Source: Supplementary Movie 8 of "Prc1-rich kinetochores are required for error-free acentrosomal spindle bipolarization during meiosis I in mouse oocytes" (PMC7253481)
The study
The authors delete the gene for Ndc80, a kinetochore component that anchors spindle microtubules, in mouse oocytes (Ndc80 f/f Zp3-Cre). They film living oocytes to ask how spindles, which form here without centrosomes, are organised in meiosis I (MI) and meiosis II (MII).

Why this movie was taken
It is a cell-fusion experiment. Two zona-free Ndc80-deleted oocytes, one at the germinal vesicle (GV) stage (labelled MI, green outline in the first frame) and one in metaphase II (labelled MII, magenta outline), were attached to each other and fused with an electric pulse. EGFP-Map4 marks microtubules (green) and H2B-mCherry marks chromosomes (magenta). Single panel; each frame is a projection of 12 confocal planes 6 µm apart, taken every 5 min. The printed clock (h:min:s) runs from -00:50:06 to 04:05:13; zero is nuclear envelope breakdown (NEBD) of the MI nucleus. No scale bar is visible in the frames seen.

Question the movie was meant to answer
When an MI oocyte without Ndc80 shares cytoplasm with an MII oocyte, how do microtubules arrange around the MI chromosomes?

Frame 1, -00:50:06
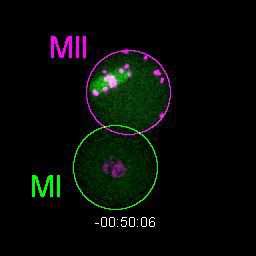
Two mouse oocytes at different meiotic stages are being brought into one cytoplasm, both lacking the kinetochore's main microtubule anchor. Oocytes have no centriole-based centrosomes, so microtubules grow from acentriolar organising centres and around chromatin, where Ran-GTP frees assembly factors (a gradient that mouse meiosis I can do without [PMC2556383]), and motors and crosslinkers then sort them into two poles. Ndc80 normally ties kinetochores to these fibres so that chromosomes align. Fusion asks whether spindle organisation around MI chromosomes depends on the chromosomes themselves or on the stage of the surrounding cytoplasm.

The MII oocyte already has an elongated microtubule array near its cortex, rich in EGFP-Map4, so a spindle-like structure can persist here without Ndc80. Its chromosomes are poorly held: one H2B cluster sits mid-spindle, others lie along it or toward its ends, and several are at the cell periphery, some perhaps polar-body remnants. This fits lost kinetochore anchorage.

The GV oocyte is still in prophase arrest or just leaving it: its H2B signal is dim and confined to a central nucleus, and Map4 is diffuse with no array. Its diffuse Map4 is also clearly dimmer than the MII oocyte's, by about a third, so if the cytoplasms have joined they have not yet evened out. Once joined, the MII cell's high Cdk1 activity, known from other work, should push this nucleus toward NEBD.

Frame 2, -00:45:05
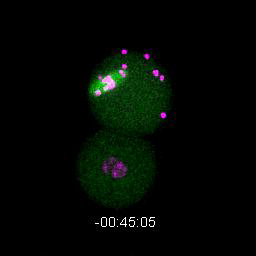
The MII oocyte keeps its microtubule array while individual chromosomes shift on it. The Map4-rich array still lies against the cortex with much the same axis. Its central H2B mass has changed outline and now appears to include a chromosome that sat separately on its flank. At the array's inner end the outlying chromosomes have regrouped, but they have not moved to the middle. Motors and microtubule growth can probably still push chromosomes around without Ndc80, but nothing holds them stably at the equator. Some of the apparent merging could be overlap in the projection.

The peripheral H2B bodies barely move and gather no visible Map4. Some sit right at the cell edge, so they may be outside the shared cytoplasm, or too small or distant to drive detectable assembly.

The GV nucleus keeps its bounded, patchy chromatin with no array around it, as expected 45 minutes before NEBD. With the outlines gone, a dark cleft still marks the contact, so cytoplasmic joining remains unproven.

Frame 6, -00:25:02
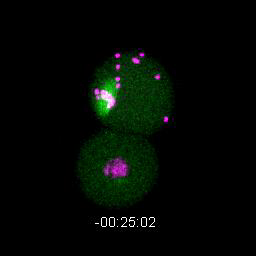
The MII array is being reoriented and its chromosomes redistributed. Its axis swings along the cortex, and the Map4-rich region becomes shorter and broader, which could be real compaction or tilting out of the projection plane. The chromosome near its outer end joins the main mass, which becomes a curved band across the array, so many chromosomes can still gather near mid-spindle without Ndc80, probably through chromosome-arm motors and microtubule crowding. Others fail: those at the inner end string out toward the periphery, beyond the bright Map4.

Some peripheral H2B bodies also shift toward the top of the cell, so they are less static than they first seemed. Whole-cell turning or cytoplasmic flow could contribute, though their unequal movements do not fit simple in-plane rotation.

The two oocytes are probably already exchanging cytoplasm. Total H2B in the GV nucleus rises by about two-thirds in 20 minutes, which condensation alone would not do, while the faint H2B haze in the MII cytoplasm falls by about a fifth and an isolated MII chromosome body shows no comparable steady fading, which argues against simple bleaching. Free H2B-mCherry therefore seems to cross and be imported into the nucleus, although new synthesis in the GV oocyte could add to it. Diffuse Map4 also begins to even out between the cells, so the cleft is probably only the narrow waist of a fused pair. A faint Map4 patch appears beside the nucleus, possibly early perinuclear nucleation.

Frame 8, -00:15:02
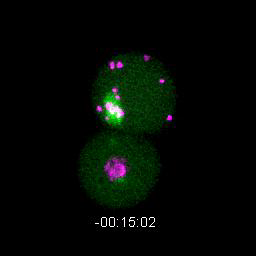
The MII array travels along the cortex toward the GV oocyte as a unit, crossing roughly an eighth of the cell's diameter in ten minutes while keeping its chromosome band across the middle. The two H2B chromosomes at its inner end keep pace, so they are probably held by microtubules. The pair on its cortical flank separates, with one chromosome moving toward the leading end, as expected of weak, changeable attachment without Ndc80. The chromosomes near the top of the cell lose ground to the array and drift toward its side, while those on the far side barely move. Cytoplasmic flow or out-of-plane turning could contribute, as could pulling toward the fusion partner.

The GV oocyte shows more sign of preparing for NEBD. The Map4 patch beside its nucleus persists and sharpens, supporting an acentriolar organising centre, and a faint second focus appears near the contact site. Its chromatin rounds up and grows more uneven, consistent with condensation or nuclear turning. Its nuclear H2B keeps rising as the MII cytoplasm's H2B haze keeps falling, as expected if free H2B is still passing from one cell to the other.

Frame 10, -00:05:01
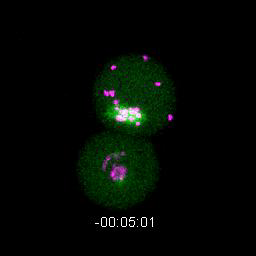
The GV oocyte is condensing its chromosomes, and its nuclear envelope is probably already leaking by the end of this interval. The patchy H2B mass resolves into threads along a curved boundary, probably inside the nuclear envelope, and a compact ring-like cluster that may surround the nucleolus. Total nuclear H2B still rises to -00:10 and then drops by about a third in five minutes as the haze between the chromosomes vanishes. Condensation would concentrate this signal rather than remove it, so free H2B has most likely escaped into the cytoplasm. Map4 persists beside the cluster, while the focus near the contact site gives way to one at the nuclear rim, as dynein-driven gathering of organising centres would predict. The nucleus is thus flanked by two Map4 foci on opposite sides, the stronger one away from the partner.

The MII array turns to lie along the contact side and lengthens. Its chromosome band opens into two groups, then clusters spread along much of the array, so earlier equatorial gathering was temporary, as expected of weak kinetochore anchorage, though tilting may contribute.

Two chromosomes near the top apparently travel about a third of a cell diameter toward the array within five minutes, so they are probably inside the cytoplasm rather than polar-body remnants. Microtubule pulling or streaming could carry them.

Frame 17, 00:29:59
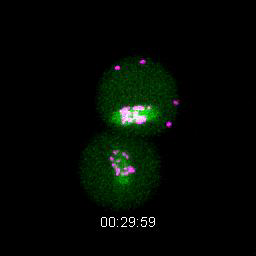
The GV oocyte's nucleus has broken down and microtubules quickly link two nucleation sites across its MI chromosomes. Around NEBD, the H2B ring contracts into a solid cluster, as expected if the nucleolus inside it dissolves. Over the next half hour the cluster loosens into separate bodies, probably bivalents, which spread into an open loop. At NEBD, Map4 is brightest in the focus away from the partner cell, with a weaker focus at the opposite rim. By about 00:20 Map4 fills the space between them, and by 00:30 it forms a continuous column about half a cell diameter long, still brightest near its far end early on. Two organising centres probably seed the column and chromatin-driven assembly fills it in. It is elongated but has no focused poles, and its chromosomes have no equator, so it is not yet a bipolar spindle.

The MII array lengthens and gains two Map4-rich ends largely free of chromosomes. The stragglers beside it are drawn in by about 20 to 30 minutes, supporting microtubule transport without Ndc80. The earlier spreading was therefore partly reversible, though the mass remains uneven. One chromosome on the far side instead drifts to the cell edge, apparently beyond capture. Map4 in the MI array is about half that in the MII array, which could reflect its recent NEBD or the still incomplete evening-out of the two cytoplasms.

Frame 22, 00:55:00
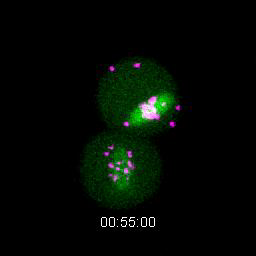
The MI chromosomes are being pushed apart by microtubules assembling among them. The Map4 column keeps nearly the same length and gains little Map4, but it broadens slightly and its half toward the partner fills in until the earlier far-end peak no longer dominates. The bivalents separate and many line its flanks, resembling the outward movement known from normal MI oocytes, where chromosome arms are pushed to the spindle surface. This early spreading apparently does not need Ndc80. Whether the column is truly bipolar is unclear: its ends remain diffuse and Map4 is far weaker than in the MII array.

The MII spindle swings obliquely and its chromosomes gather into a compact band between two Map4-rich halves, again without Ndc80. Alignment is incomplete: one chromosome emerges by 35 minutes and stays near the pole facing the MI cell, and another appears within the opposite half by 50 minutes. The earlier capture of stragglers was therefore probably not stable for all chromosomes.

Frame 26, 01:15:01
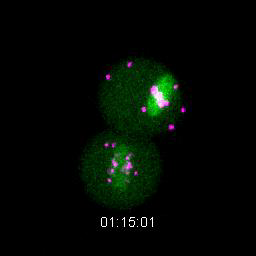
The two spindles now behave differently in the same fused pair. The MII chromosomes tighten into a narrow plate across two Map4-rich halves, so most can align without Ndc80, although a more edge-on view may exaggerate the narrowing. The whole spindle steepens and retreats from the contact, weakening the earlier idea that it was pulled toward the partner. Chromosomes near the top edge shift in the same rotational sense, so cell turning or cytoplasmic flow probably contributes. Two chromosomes remain unaligned: one trails beside the inner end, while the other leaves the outer half for the spindle margin.

The MI microtubules keep their diffuse column without clearly lengthening or focusing. Bivalents concentrate along its two flanks rather than at an equator, and two drift away near the end facing the partner, as expected if outward pushing outpaces anchorage. Diffuse Map4 is now only moderately brighter in the MII oocyte, the gap having narrowed since the start as expected of joined cytoplasms, so lack of reporter probably does not explain why the MI array holds little more than half as much Map4 as the MII spindle.

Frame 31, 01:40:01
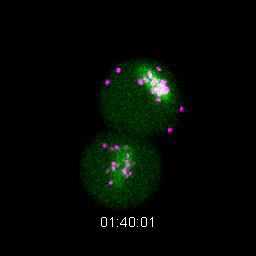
The MII spindle loses the tight chromosome plate it had built, so alignment without Ndc80 may again be temporary. The Map4-rich body swings through vertical to lie obliquely along the cortex, while the H2B band keeps nearly its old slant and ends up almost parallel to the long axis. By 01:35 a small group separates, and by 01:40 individual chromosomes stand apart in a cluster twice as broad, though the array itself keeps its length. Weak anchorage probably lets the spindle turn and chromosomes slip, though tilting that shows the plate face-on could produce much of this. No two sets move poleward, so this does not look like anaphase. The chromosome on the cortical flank travels with the turning spindle, while the far-side ones barely move, favouring spindle rotation or local flow over whole-cell turning.

The MI array stays a broad, weak column. Bivalents still line its flanks, and several string out from the end facing the partner without forming an equator. Map4 there is still only about six-tenths of that in the MII spindle 100 minutes after NEBD.

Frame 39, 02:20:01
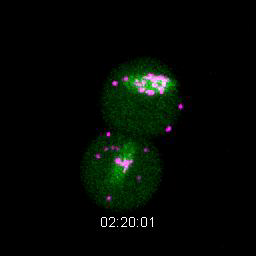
The MI chromosomes split into two groups: some gather midway along the microtubule column while others are pushed out of it. From about 01:45 bivalents on its flanks draw into two clumps at the same level, and by 02:20 these form one compact cluster with weak Map4 extending on both sides. The earlier lack of an equator is therefore partly reversed, and the array looks more bipolar, though its ends remain unfocused. The column also narrows by about a tenth without gaining Map4, as expected if existing microtubules are being bundled. About eight H2B bodies lie outside, one reaching the cell edge beside the cleft and another moving toward the cortex opposite the partner. Arm-based pushing without Ndc80 anchorage probably ejects them, while crosslinking of the column may gather the rest.

The MII spindle keeps swinging until it lies along the cortex opposite the contact. Its chromosomes spread into an irregular ring around a Map4-rich interior, with no separation into two sets. The H2B mass becomes about a quarter longer than the plate at 01:30, which tilting a flat plate could not do, so some chromosomes have truly spread along the array. As its inner end nears the stragglers, at least one apparently joins the array and another reaches its tip. Map4 remains much stronger here, so the difference between the spindles persists.

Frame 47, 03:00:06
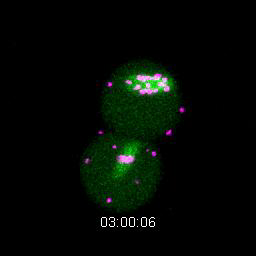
The MI chromosomes now form a compact plate across a column of microtubules that looks bipolar, despite lacking Ndc80. The cluster flattens gradually and is a short, dense bar by about 02:55, while Map4 on its two sides becomes narrower and slightly brighter with no rise in total. Crosslinkers and motors are probably bundling the existing antiparallel microtubules, and arm-directed forces may centre the chromosomes. In mouse MI, Ndc80 is needed for spindle bipolarization, and it recruits the antiparallel crosslinker PRC1 to kinetochores [PMC12214816]. MII cytoplasm may therefore be supplying crosslinking that these kinetochores cannot, and diffuse Map4 is now almost equal in the two cells, as mixed cytoplasm should be.

Gathering is selective. Of the chromosomes near the contact-facing half, some move in and apparently join the plate, one stays beside the column, and others drift to the cortex on both sides. Capture probably depends on proximity to the column, as there is no stable anchorage.

The MII spindle stops swinging. Its chromosomes stay around the rim of a Map4-filled interior, separating into more distinct bodies without splitting into two sets. The ring reaches about 40 per cent longer than the plate at 01:30, so it is real scattering along the array and not only a tilted plate. One straggler joins its tip; another drifts to the cortex.

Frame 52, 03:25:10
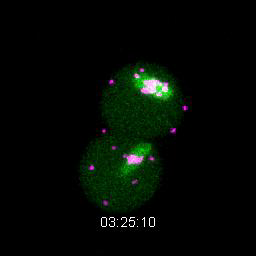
The MI spindle keeps its bipolar form and its plate, but individual chromosomes still come and go. Its Map4-rich axis tilts while the H2B bar keeps nearly its old slant, so the plate ends oblique to the axis, and the bar thickens slightly by 03:20. Without Ndc80, crosslinked microtubules can probably turn without carrying the chromosomes rigidly. A straggler closes on the plate as another chromosome appears to leave the plate's edge and drift outward, suggesting exchange rather than stable capture, though their identities are uncertain. The contact-facing half becomes better defined and stays brighter in Map4 than the other half. Cortical chromosomes remain stranded.

The MII spindle's pause was brief: from about 03:10 it turns back, opposite to its earlier swing. Its chromosome ring shortens by about a fifth and partly collapses into a dense mass while the Map4 array shortens little, so chromosomes are probably regathering, though tilt may contribute. Two chromosomes instead slip off its inner tip toward the cortex. No two sets separate, so anaphase remains unsupported, and Map4 is still stronger here than around the MI chromosomes.

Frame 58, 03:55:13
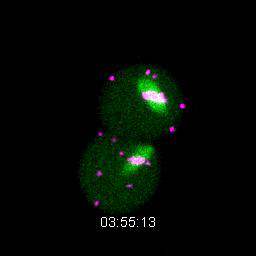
The MII spindle again shows a compact chromosome plate between two clear Map4-rich halves. The spindle swings steeper and its centre moves inward from the cortex, while the open H2B cluster narrows gradually into a band by 03:50. Chromosomes may be regathering, but the cluster keeps its length as it narrows, so a plate turning from face-on to side-on could look the same over these minutes. The two chromosomes that slipped off the inner tip stay near the cortex as the spindle moves away from them.

The MI spindle holds its bipolar form and plate, with both halves visible and only a modest further rise in Map4. Steady bundling by crosslinkers and motors could sustain this without Ndc80. Chromosomes still exchange at its margins: one on the outer flank closes in and touches the plate by about 03:50, while another on the opposite flank joins the plate around 03:35 and pulls away again by 03:45. A third drifts toward the cleft, with no visible crossing. Neither spindle separates two chromosome sets, so both remain metaphase-like.

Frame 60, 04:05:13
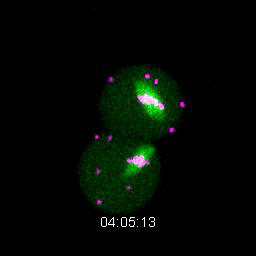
The MI spindle recaptures a chromosome it had let go. The one that pulled away from the plate's flank by 03:45 moves steadily back and touches the plate's edge by 04:05, while the one on the opposite edge stays in contact. Without Ndc80, arm motors and bundled microtubules can probably still draw in nearby chromosomes. Those near the cleft instead drift along the cell edge, out of reach. The plate becomes more irregular, but both Map4 halves persist.

The MII spindle keeps moving inward with a narrower plate still oblique to its axis. Its two inner-tip stragglers also move inward; weak microtubule links or local flow could carry them, as other cortical chromosomes barely move.

Neither spindle enters anaphase. The MI chromosomes thus keep a bipolar array, error-prone but early: in the study's unfused examples, an Ndc80-deleted MI oocyte still has scattered bivalents around an irregular microtubule mass five hours after NEBD, and even an oocyte with Ndc80 becomes clearly bipolar only around four hours. Diffuse Map4 is now equal in the two cells, so their cytoplasm has probably mixed. MII-stage cytoplasm may have supplied crosslinking activity that replaces a kinetochore contribution, though an MI–MI fusion is still needed to exclude an effect of fusion itself.

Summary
Acentriolar organising centres and chromatin nucleate microtubules in these oocytes, and motors and crosslinkers sort them into two poles. The MII oocyte enters with a Map4-rich spindle (-00:50), which persists to 04:05 despite lacking Ndc80. It circles most of the way round the cell until about 02:20, pauses, then turns back from about 03:10. Its chromosomes form a plate by 01:15, spread into a ring up to about 40 per cent longer than that plate by 02:55, and regather by 03:50; tilting explains only part of this.

The GV oocyte's nucleus gains H2B as the MII cytoplasm loses it, condenses its chromosomes, and begins to leak by -00:05. Two unequal Map4 foci flank it, and by 00:20 to 00:30 a weak, unfocused column joins them. By 00:55 to 01:15 bivalents line its flanks and some are pushed away. From about 01:45 many gather midway, and by 02:20 they form one cluster. The column then narrows without gaining Map4, and by 03:00 a dense plate sits across a bipolar-looking spindle, which lasts to 04:05 as chromosomes join and leave its margins. Others remain stranded peripherally. Neither spindle visibly separates two chromosome sets.

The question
Microtubules around the MI chromosomes first form a diffuse column, then a bipolar spindle with most chromosomes across its middle. The 01:15 frame shows the unfocused stage, 02:20 the transition, and 03:00 to 04:05 the bipolar state. The cytoplasms very probably mix: diffuse Map4, about one and a half times brighter in the MII oocyte at first, falls there and rises in its partner until both are equal, and free H2B behaves similarly, although new synthesis may contribute. The cleft is then the waist of a fused pair. In the study's unfused examples, an Ndc80-deleted MI oocyte has no stable bipolar spindle five hours after NEBD, and one with Ndc80 takes about four. Bipolarity here by about three hours therefore suggests that MII cytoplasm replaces something MI kinetochores normally provide. Other work shows that Ndc80 recruits the antiparallel crosslinker PRC1 to MI kinetochores [PMC12214816], so crosslinking is the likely candidate, but no crosslinker is imaged here. This is a single pair, and MI–MI fused Ndc80-deleted oocytes are needed to show that the MII partner, not fusion itself, matters.

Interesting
1. The MI spindle holds only about half as much Map4 as the MII spindle even after diffuse Map4 has evened out, and its contact-facing half is brighter late. Its chromosomes may nucleate less, or another factor may spread more slowly than Map4. The difference is fairly clear, its cause uncertain. Tubulin imaging and a crosslinker such as Prc1, tagged in the MII oocyte only, would test this.

2. Chromosomes near the MI column can rejoin it, while most peripheral ones stay stranded without visible Map4. Capture may need a minimum distance or local chromatin signal. I am moderately confident; some peripheral bodies could be polar-body remnants. Three-dimensional tracking, Ran sensors and arm-motor (Kid) inhibition would help.

3. The MII spindle roams and ends farther from the cortex, whereas normal MII spindles stay cortical. Several peripheral chromosomes barely move meanwhile, so whole-cell turning is unlikely to explain all of it. Lost Ndc80, stray chromatin or fusion could disturb actin-based anchorage. The movement is clear, its cause a guess. Actin imaging in fused and unfused oocytes, with and without Ndc80, would separate these.

